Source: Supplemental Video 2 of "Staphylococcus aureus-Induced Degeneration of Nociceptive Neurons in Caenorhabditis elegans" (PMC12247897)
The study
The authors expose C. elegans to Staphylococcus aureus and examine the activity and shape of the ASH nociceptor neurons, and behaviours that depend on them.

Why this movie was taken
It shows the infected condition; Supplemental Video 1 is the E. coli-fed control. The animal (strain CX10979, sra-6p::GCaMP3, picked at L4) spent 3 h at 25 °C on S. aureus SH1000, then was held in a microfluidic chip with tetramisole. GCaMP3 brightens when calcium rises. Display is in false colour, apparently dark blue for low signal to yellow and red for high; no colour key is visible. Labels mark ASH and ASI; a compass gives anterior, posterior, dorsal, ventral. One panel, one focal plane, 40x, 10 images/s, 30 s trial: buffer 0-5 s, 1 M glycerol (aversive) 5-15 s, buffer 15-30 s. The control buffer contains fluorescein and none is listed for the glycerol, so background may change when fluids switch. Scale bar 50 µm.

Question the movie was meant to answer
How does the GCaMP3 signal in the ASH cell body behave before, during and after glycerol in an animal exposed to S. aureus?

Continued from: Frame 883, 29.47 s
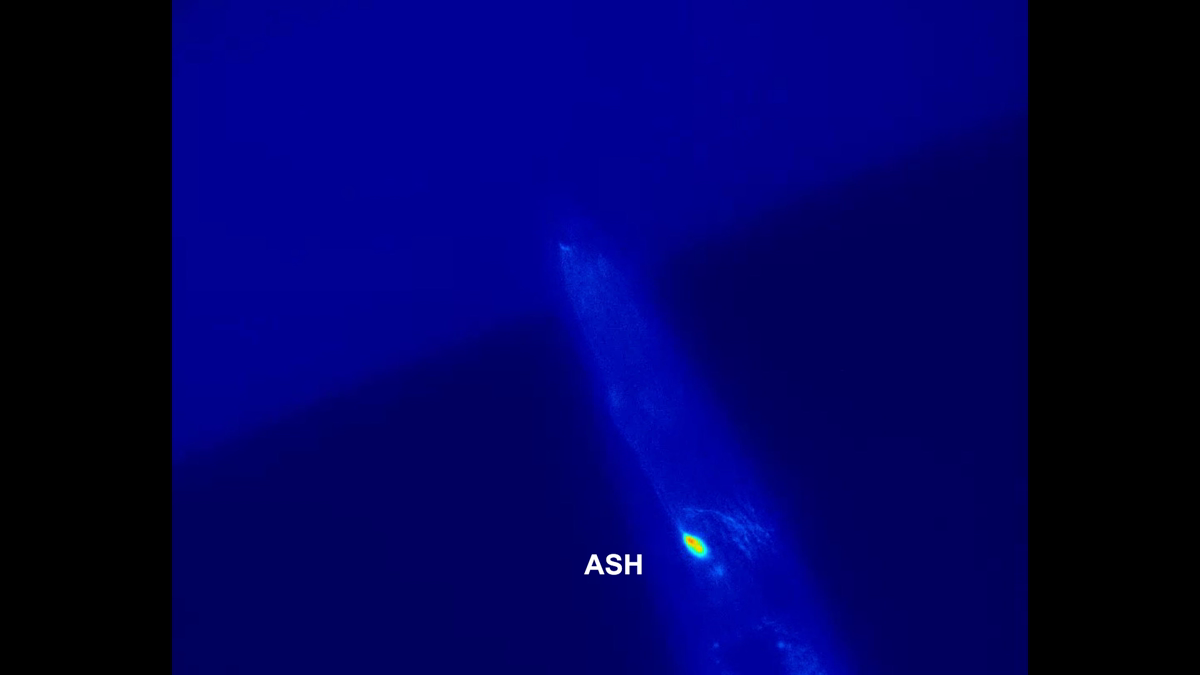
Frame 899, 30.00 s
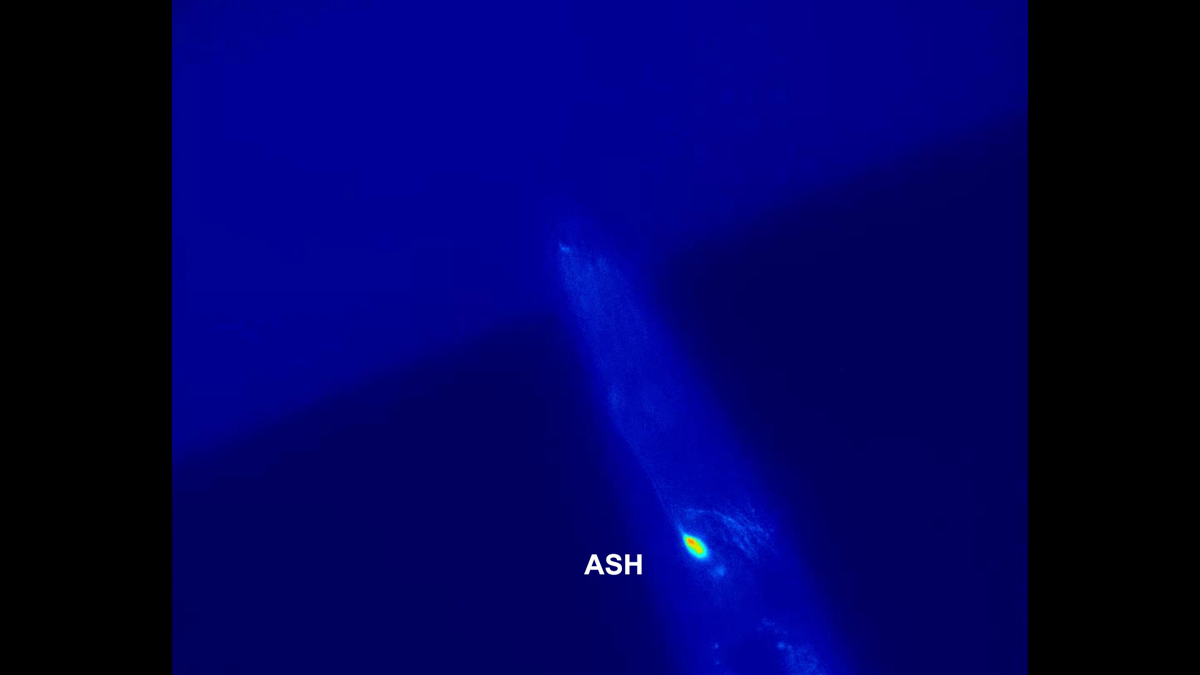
ASH is still losing calcium slowly over the last 0.5 s of the trial: its cell body keeps a small hot anterior core, and the GCaMP3 signal drifts down at the same slow rate as in the preceding second and a half, only just above the flicker between images. The cell has therefore not settled at a resting level when the recording stops. The dendrite and nerve-ring processes do not change beyond slight flicker in their fine texture, and buffer still surrounds the nose, so nothing suggests renewed drive at the cilium.

The trial ends about 14.6 s after washout with no late rebound visible and with the soma still somewhat above its pre-glycerol level, while the main nerve-ring process has already returned to, or slightly below, its own. Pumps and exchangers have probably finished sooner in the thin process than in the soma, though a focus change after the head's slide could also dim the process. Bleaching would lower the soma rather than hold it up, so the remaining excess is more likely calcium than fading. An effect of S. aureus cannot be judged from this animal alone.

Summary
ASH detects harsh stimuli with a cilium at the nose. In other work, high osmolarity opens OSM-9/OCR-2 TRPV channels there, depolarization admits calcium through voltage-gated channels, and the axon drives escape, which tetramisole masks here. GCaMP3 in the soma reports the later calcium step, not detection itself.

The soma was steady in buffer, apart from a slow fall of about 6%, from illumination (0.13-0.20 s) to 5.35 s. Fluorescein withdrew from the nose at about 5.4 s, marking glycerol's arrival. Somatic calcium stayed flat for about 1.5 s, began to rise near 7 s, and passed into the top of the display range near 11 s. It kept climbing while glycerol lasted, at a rate that dropped to about a quarter between 11 and 15 s. Buffer returned at about 15.2-15.4 s, and the signal peaked near 17 s. Calcium then fell smoothly, probably as pumps and exchangers outpaced entry, leaving the top of the range by about 24 s and ending about a quarter of the rise or less above its starting level at 30 s.

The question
In this S. aureus-exposed animal, ASH's soma is steady before glycerol (5.35 s), rises slowly and substantially during it (12.83 s), stays high after washout (19.24 s) and returns most of the way, still falling, by the end (30.00 s). The movie clearly answers direction and approximate timing. It answers amplitude and complete recovery only partly: the core clips from about 11 to 24 s, the false-colour scale is uncalibrated, focus and bleaching may contribute, and the unlit 0.00 s frame is no baseline. No separate off response is visible, though one is reported for 1 M glycerol in unstressed worms (PMC6062085) and clipping could hide an early one.

In the E. coli-fed control movie, with a similar resting signal, the soma begins to rise within about 0.4 s of glycerol's arrival, enters the top of the range about 1.4 s after arrival (5.5 s here), plateaus by about 11 s, and spreads far more strongly into the dendrite. It begins to fall only from about 18 s and is still well above baseline at 30 s, so slow recovery is not peculiar to this infected animal. The infected animal's response is thus later, slower and smaller than this one control's; whether infection causes that needs many animals, because focus, expression and positioning also differ.

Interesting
1. Somatic calcium lags at both ends, starting about 1.5 s after glycerol arrives and peaking about 1.5 s after it leaves. The onset lag is several times that of the control animal. It could reflect weaker transduction, a higher threshold for voltage-gated entry or slow calcium handling; at the end, prolonged depolarization or a merged off response is possible. The lag is fairly certain, its cause is not. Unsaturated imaging with a faster indicator, voltage imaging, and osm-9 or egl-19 mutants would help.

2. The main nerve-ring process leads the soma: it brightens from about 6.5 s, before the head moves, gains little contrast after about 10 s, and falls in proportion sooner, reaching half of its gain near 20 s against about 24 s for the soma. Fast filling and clearing of a thin axon would explain this. Confidence is moderate for the lead at onset and lower later, when focus may have changed; a calcium-insensitive red reference and fast volumetric imaging would test it.

3. The head slides backward by about 9 µm overall and does not return, while the nose-to-soma distance stays nearly constant. The control head moves less than 1 µm, so glycerol alone need not cause this. Whole-head movement, from residual contraction or a looser hold in the channel, is more likely than lasting shrinkage. Confidence is moderate; test with buffer-to-buffer switches and ASH-ablated animals.

